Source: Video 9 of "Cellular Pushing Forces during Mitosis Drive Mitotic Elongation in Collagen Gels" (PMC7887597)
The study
The authors embed single MDA-MB-231 human breast cancer cells in three-dimensional type I collagen gels, film them in mitosis, and test how a cell surrounded by matrix makes room to divide.

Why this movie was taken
It belongs to the part on cell shape and volume during mitosis. A live cell, with no inhibitor mentioned for this movie, was imaged as confocal z-stacks (2 µm steps) and reconstructed in 3D with IMARIS; the related figure uses 1 mg/mL collagen. The cells express GFP-alpha-tubulin (microtubules) and RFP-histone (chromosomes); collagen is imaged by reflectance. There is one panel, a box seen obliquely. The grey speckle is probably collagen reflectance. The yellow translucent surface and the orange surface inside it are not explained in the caption, so what each represents is unsure. Scale bar 10 µm; no clock is printed, the frame interval is not stated, and some frames are repeats.

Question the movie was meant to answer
What happens to the three-dimensional shape and the total volume of a cell in a collagen gel over the course of mitosis?

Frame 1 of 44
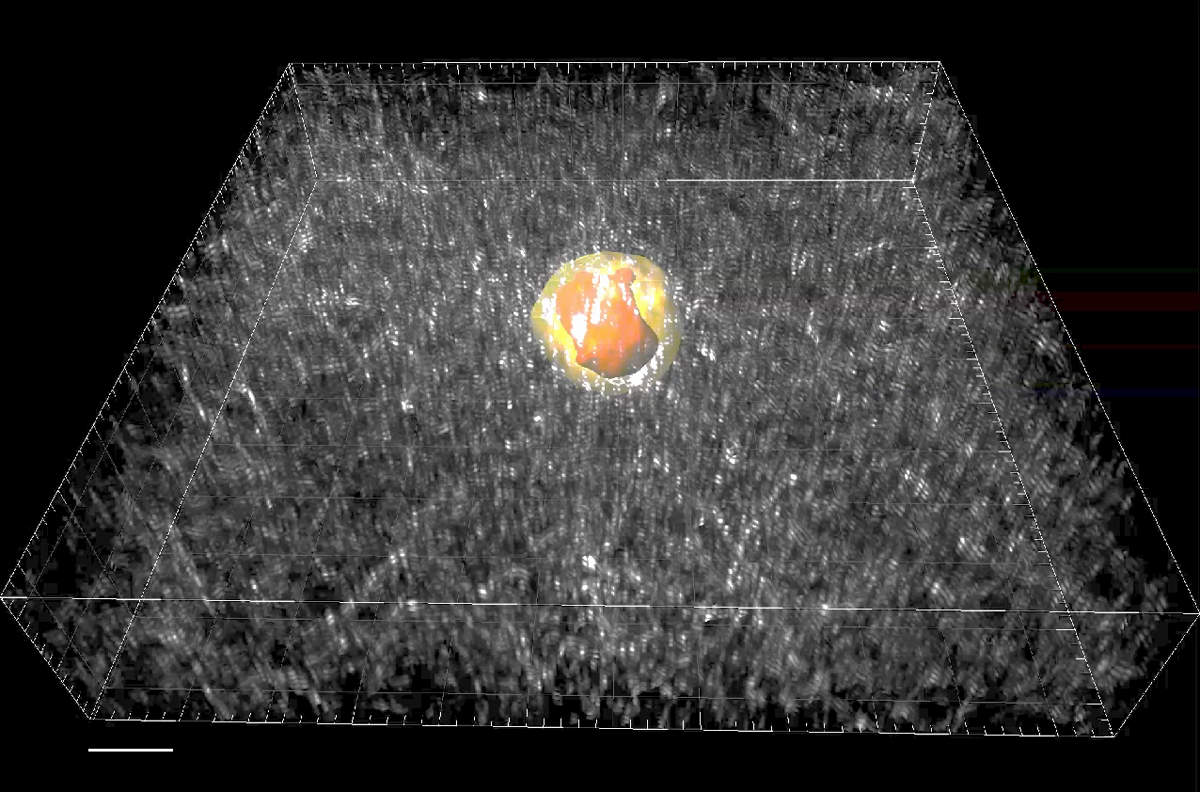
A single breast cancer cell sits embedded in a mesh of type I collagen fibrils and appears to have already rounded up for division. In other cells, mitotic entry dissolves focal adhesions, stiffens the actomyosin cortex and raises osmotic pressure, so the cell becomes a sphere with room for its spindle. Microtubules (GFP-tubulin) then capture and align the chromosomes (RFP-histone) before pulling them apart, the cell elongates and a contractile ring splits it. On a dish, that elongation meets little resistance; in a gel, the cell has to push against the fibrils around it. The experiment asks how the cell's shape changes under that confinement, and whether it gains volume or only redistributes it.

Here the outer surface, probably the cell boundary, is nearly spherical and about 17–18 µm across, with no furrow and no long protrusion, only a faint point on one flank. The surface inside is a single lumpy mass, roughly 13 by 10 µm. Its size would fit either condensed chromatin or a forming spindle, because tubulin in the study's other mitotic cells is bright in the spindle and faint through the rest of the cytoplasm. One undivided mass in a round cell fits a stage before anaphase, but cannot separate prophase from metaphase. The collagen reaches close to the cell on all visible sides, so no obvious free space surrounds it.

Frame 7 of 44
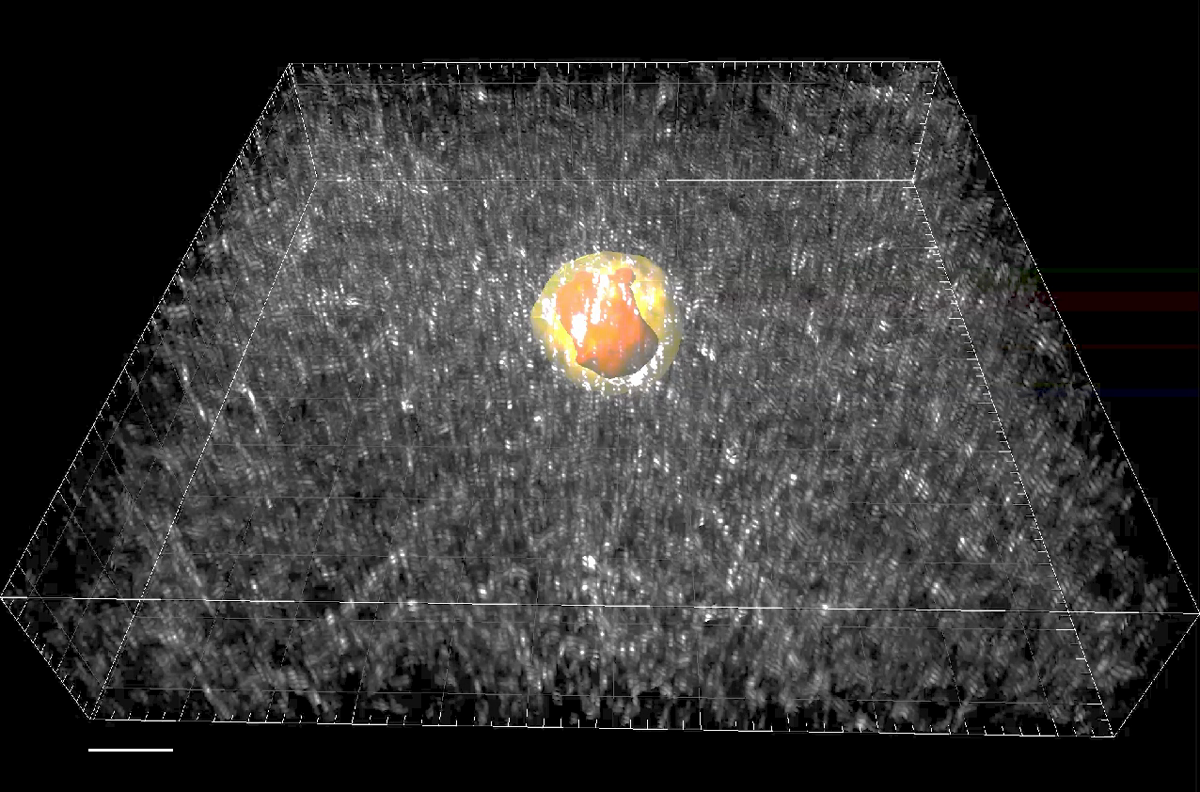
The cell shows no change over this interval: it stays round and undivided, its inner mass keeps every lobe, and no furrow or elongation has begun. The collagen fibrils around it are also in the same places, down to individual bright spots. Living cells and hydrated gels normally drift or fluctuate a little between z-stacks, so these frames are most likely one time point repeated. The stillness therefore says nothing about how long the cell waits before anaphase, and it cannot be read as a metaphase pause or as evidence of constant volume. What it does give is a fixed starting shape, a nearly spherical cell with collagen close around it, against which later elongation, swelling or fibril displacement can be judged.

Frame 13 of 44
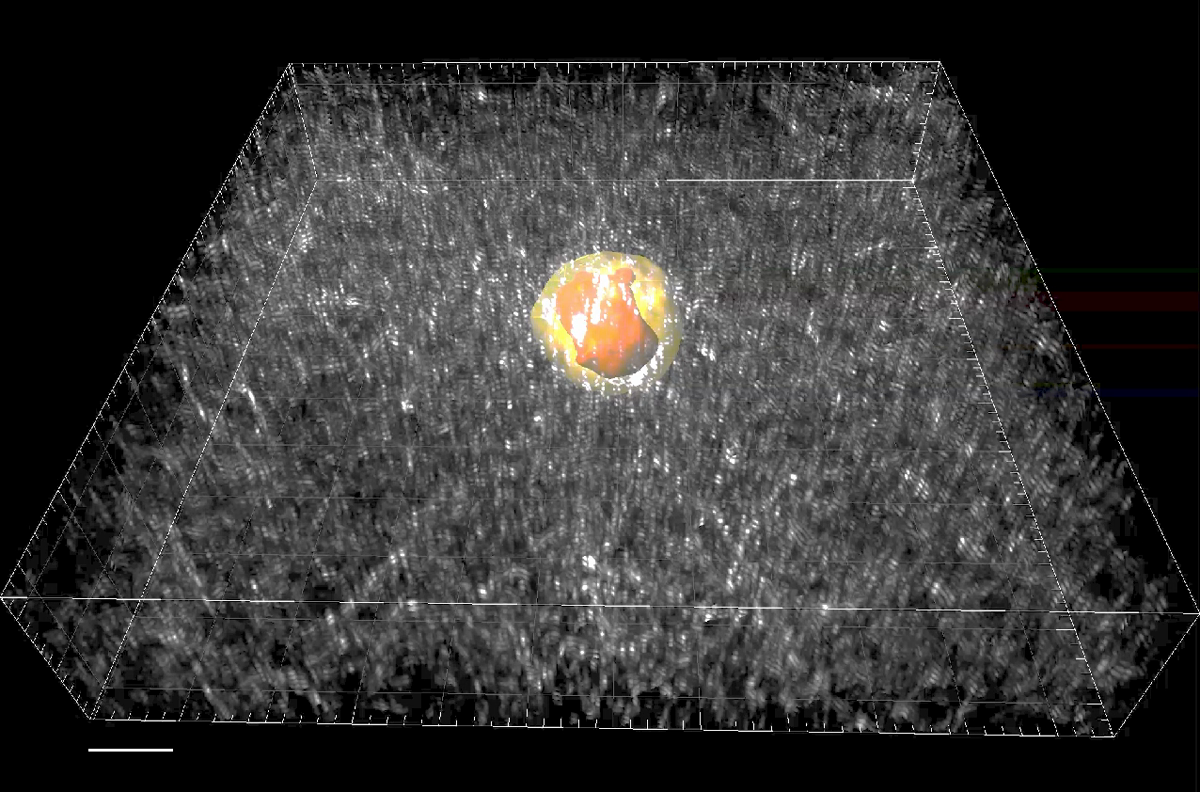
The cell is still round and undivided, and neither its outer boundary, its inner mass nor the surrounding collagen fibrils has visibly changed. This is most likely the same z-stack still being shown, so no biological time need have passed. The interval therefore adds no evidence about how long the cell stays round, whether its spindle is at work, or whether its volume holds steady. The first real test of how the cell makes room in the gel will be a frame in which the cell's outline and the fibrils next to it change together.

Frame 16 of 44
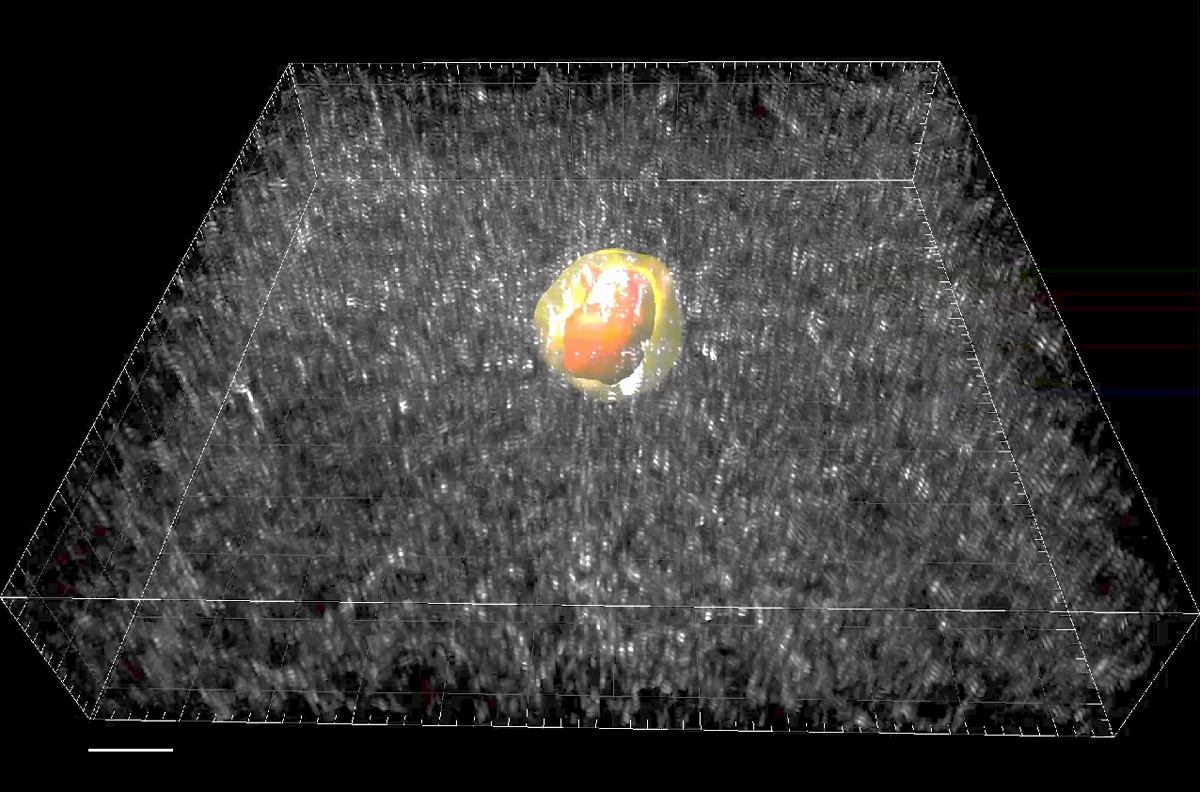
The cell has moved on to a new time point and is reorganising its interior while staying round, so its division machinery is advancing ahead of its shape. The inner mass has lost its small knobs and lobed outline and become a smoother, more compact bar, about 14 by 8 µm, lying obliquely across the cell. That size and shape match the tubulin-bright metaphase spindle in other cells of this study, which spans most of a similarly round cell, so a formed spindle is the likelier reading. If the surface instead marks chromatin, the chromosomes are gathering toward a plate, though the bar is thick for one. A spindle surface would not by itself show whether sister chromatids are still together.

The cell boundary has altered only slightly: it is about 7% longer along the direction of the inner bar and no wider across it, with no furrow. The projected outline is also about 7% larger. With 2 µm optical sections and a single oblique view, that is too little to claim swelling, although its alignment with the inner bar would fit the first push of a spindle. Several bright collagen spots beside the cell keep their positions, so this internal rearrangement has gone ahead without obviously pushing the nearby matrix aside.

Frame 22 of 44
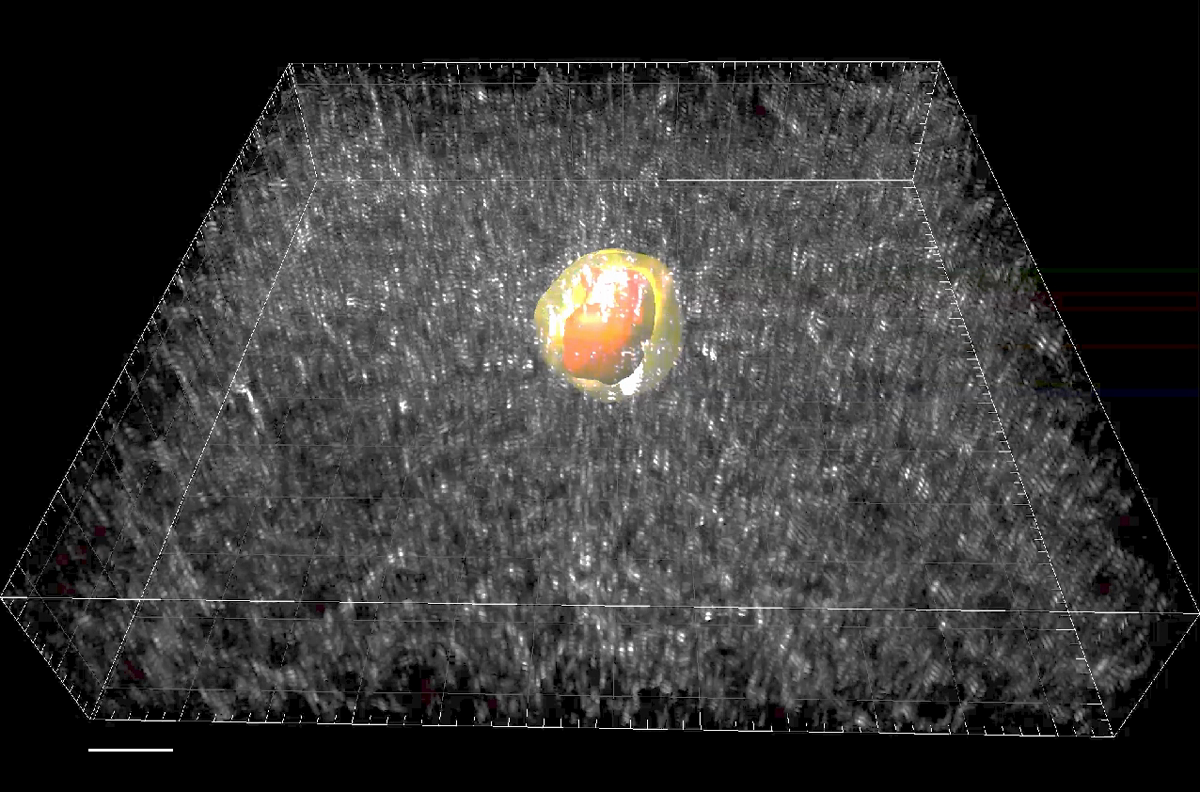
The cell shows no change over this interval: it stays round with a single compact inner mass lying obliquely across it, and neither a furrow nor elongation has begun. The collagen speckle around it is also identical, so this is most likely the second time point held on screen. The stillness therefore cannot be read as a metaphase pause, nor as evidence that the cell's volume is steady.

What the movie has sampled so far is two states of a rounded cell, one with a lobed inner mass and one with a smoother one. An unknown time separates them, and the cell's outline is nearly the same in both. If the inner surface is chromatin, the chromosomes have been gathered together but the sisters have not visibly parted, so the step that should most challenge the surrounding matrix, anaphase elongation, has not yet been seen.

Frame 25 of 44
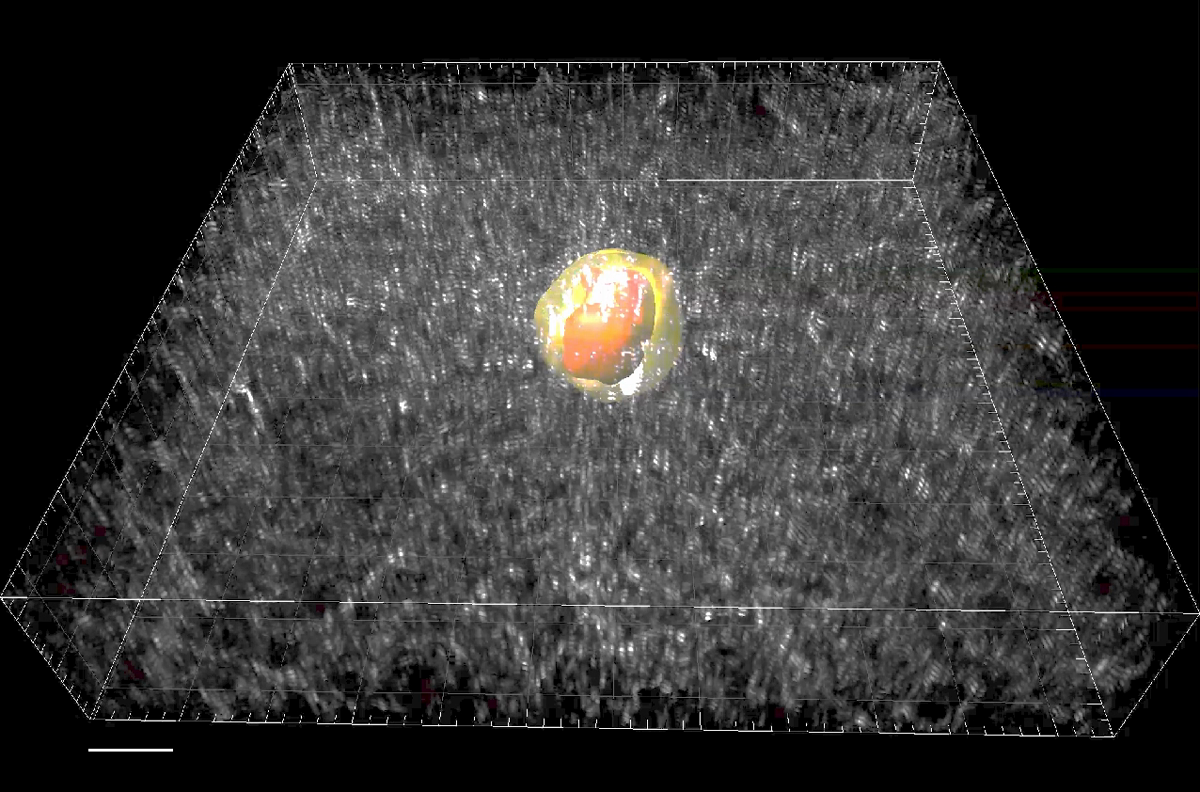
The cell shows no change: it remains round and undivided, with the same smooth oblique inner mass, no furrow and no elongation. The surrounding collagen keeps the same pattern, so this is most likely still the second time point on display, and it says nothing new about how long the cell waits or whether its volume holds.

The held view does bear on what the inner mass is. It spans about three quarters of the cell and is roughly 8 µm thick. In the study's other cells, a metaphase plate seen edge-on is a bar only about 3–4 µm thick, so if this surface is chromatin the plate is probably tilted toward the viewer or not yet fully aligned. A spindle-region surface needs no such special view. The form of a later split would not settle the matter alone, because chromatin parts into two plates but a spindle in anaphase also becomes two tubulin-rich halves joined by a midzone. A sharper test would be whether the mass splits across its long axis or along it: a spindle should draw out along its length, whereas a plate should part crosswise into two parallel bars.

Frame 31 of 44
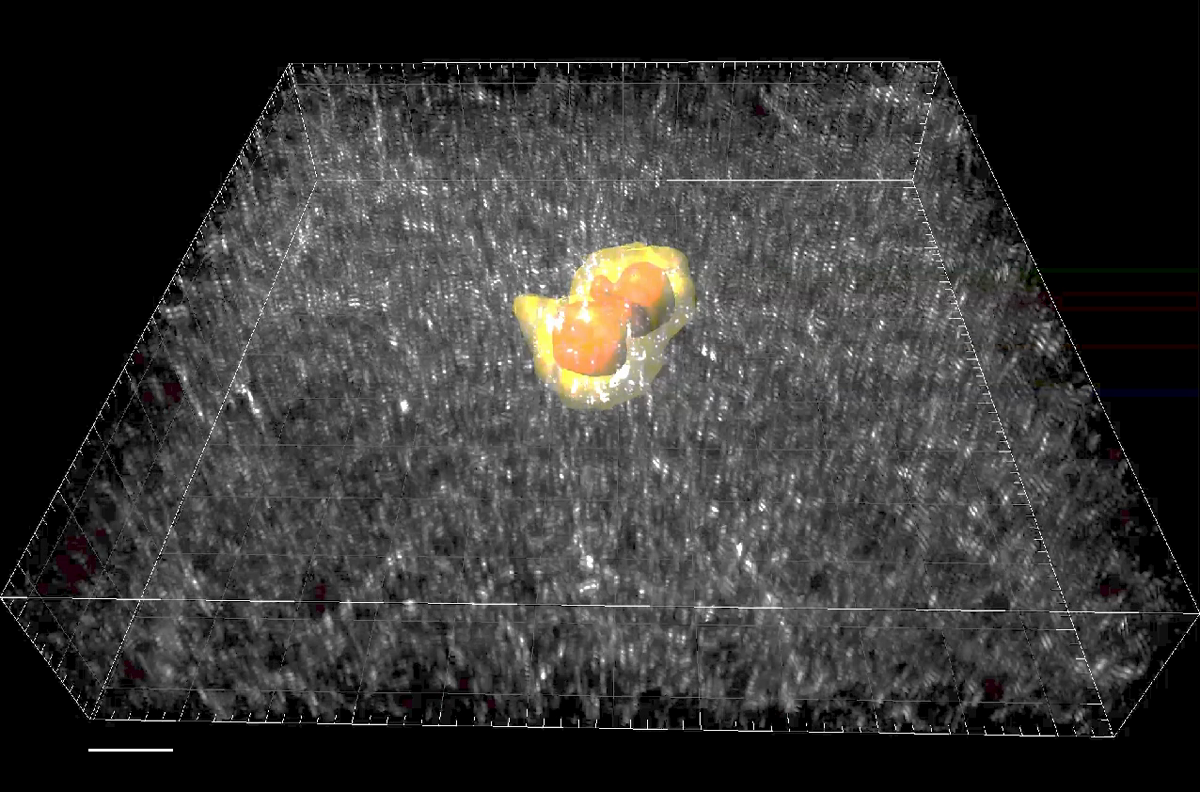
The cell has entered anaphase or later and is dividing: it has stretched by about a quarter along one axis, from roughly 19 to 23 µm, and its boundary has drawn in at the middle. The waist has moved inward by about 2 µm on each flank, so the indentation is probably a cleavage furrow made by a contractile actomyosin ring closing from both sides, while spindle elongation pushes the halves apart. The inner mass is now two large lobes joined by a narrower bridge and about 18 µm long overall.

The lobes lie along the direction in which the mass was already elongated. A metaphase plate should lie across the division axis, so unless the spindle turned, a spindle-region surface is more likely. In another cell of this study, tubulin in anaphase likewise forms two bright halves with a dimmer midzone between them. Incompletely resolved sister chromatin, or early daughter nuclei, remain possible.

One daughter half carries a pointed extension beside the furrow, about 3 µm beyond the earlier outline, and it makes the indentation on that flank look deeper than the ingression alone. It rises where the round cell already had a faint point, so a residual attachment or early protrusion may be likelier than a new bleb. The projected outline is about a fifth larger, but unseen depth could offset that, so volume gain remains untested. Collagen a few micrometres away shows no clear outward shift, although this view stacks fibrils through the depth of the gel and could hide movement at the cell's own level.

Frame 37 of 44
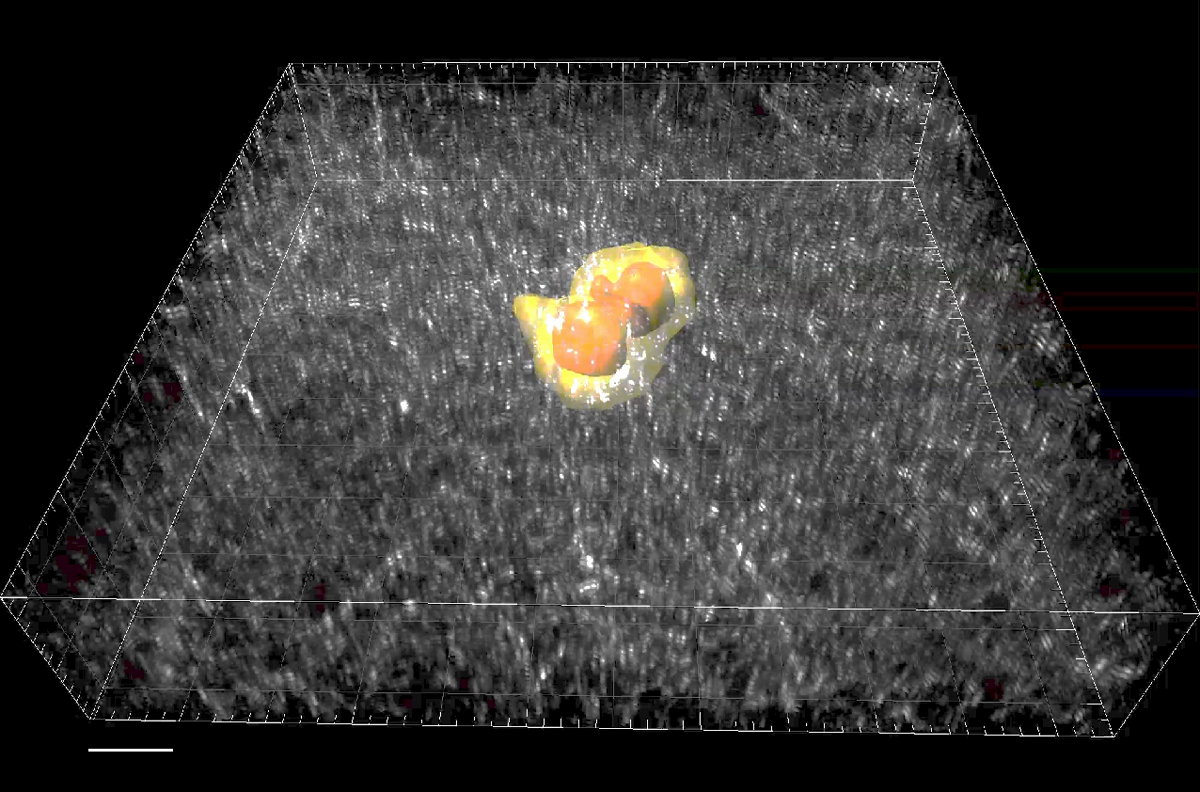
The cell is held at the same stage of division, elongated and indented at its middle, with two inner lobes still joined by a bridge. Neither the furrow, the pointed extension nor the surrounding collagen has changed, so this is most likely the third time point still on display. It does not show a stalled furrow or a matrix that has stopped yielding.

The held view does sharpen the question of what the inner lobes are. Each is rounded and several micrometres across, whereas anaphase chromatin in the study's other cells forms thin plates lying across the division axis. Half-spindle regions, or chromatin already decondensing into daughter nuclei, would fit better. A small knob beside the bridge could be midzone material or trailing chromatin, but may only reflect how the surface was drawn. The two halves are unequal in this view: the one with the extension is about 18 µm wide and the other about 14–15 µm, hardly wider than the waist between them. That could be a real size difference between the daughters or a tilt of the division axis in depth, so it should not be read as an unequal division.

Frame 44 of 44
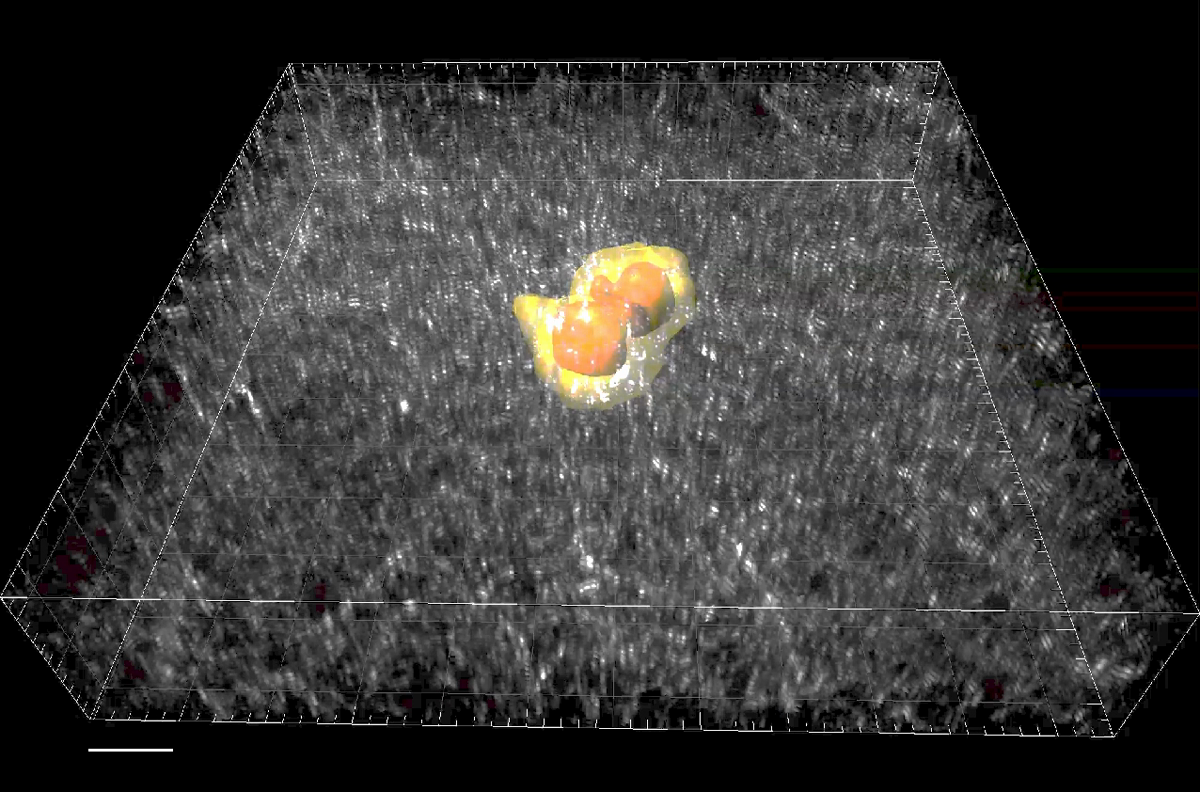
The cell ends the movie still dividing: its two halves are joined across the partly furrowed middle, and the inner lobes remain bridged. Cell and collagen are unchanged, so this is most likely the third time point still held. Completion of the furrow, separation of the daughters and their respreading are not shown.

Across three apparent time points, the cell goes from a near-sphere with one inner mass to an elongated, indented body with two lobes, so the change of shape is clear: its length along the division axis goes from about 17.5 to 19 to 23 µm. The volume is not. The projected outline grows by about 7% and then by a further fifth. If the cell were circular in cross-section throughout, its volume would rise by roughly 7% and then 10–15%, but that assumption is untested, and an error of one 2 µm section in the depth of an 18 µm cell would be about as large. Only the measured volume of the outer surface, if it is the cell boundary, could decide. The collagen shows no clear outward shift here, so this movie does not show how room is made. In the study's other movies, dividing cells push fibrils outward at the poles and draw them in beside the furrow, which is probably also what happens around this cell.

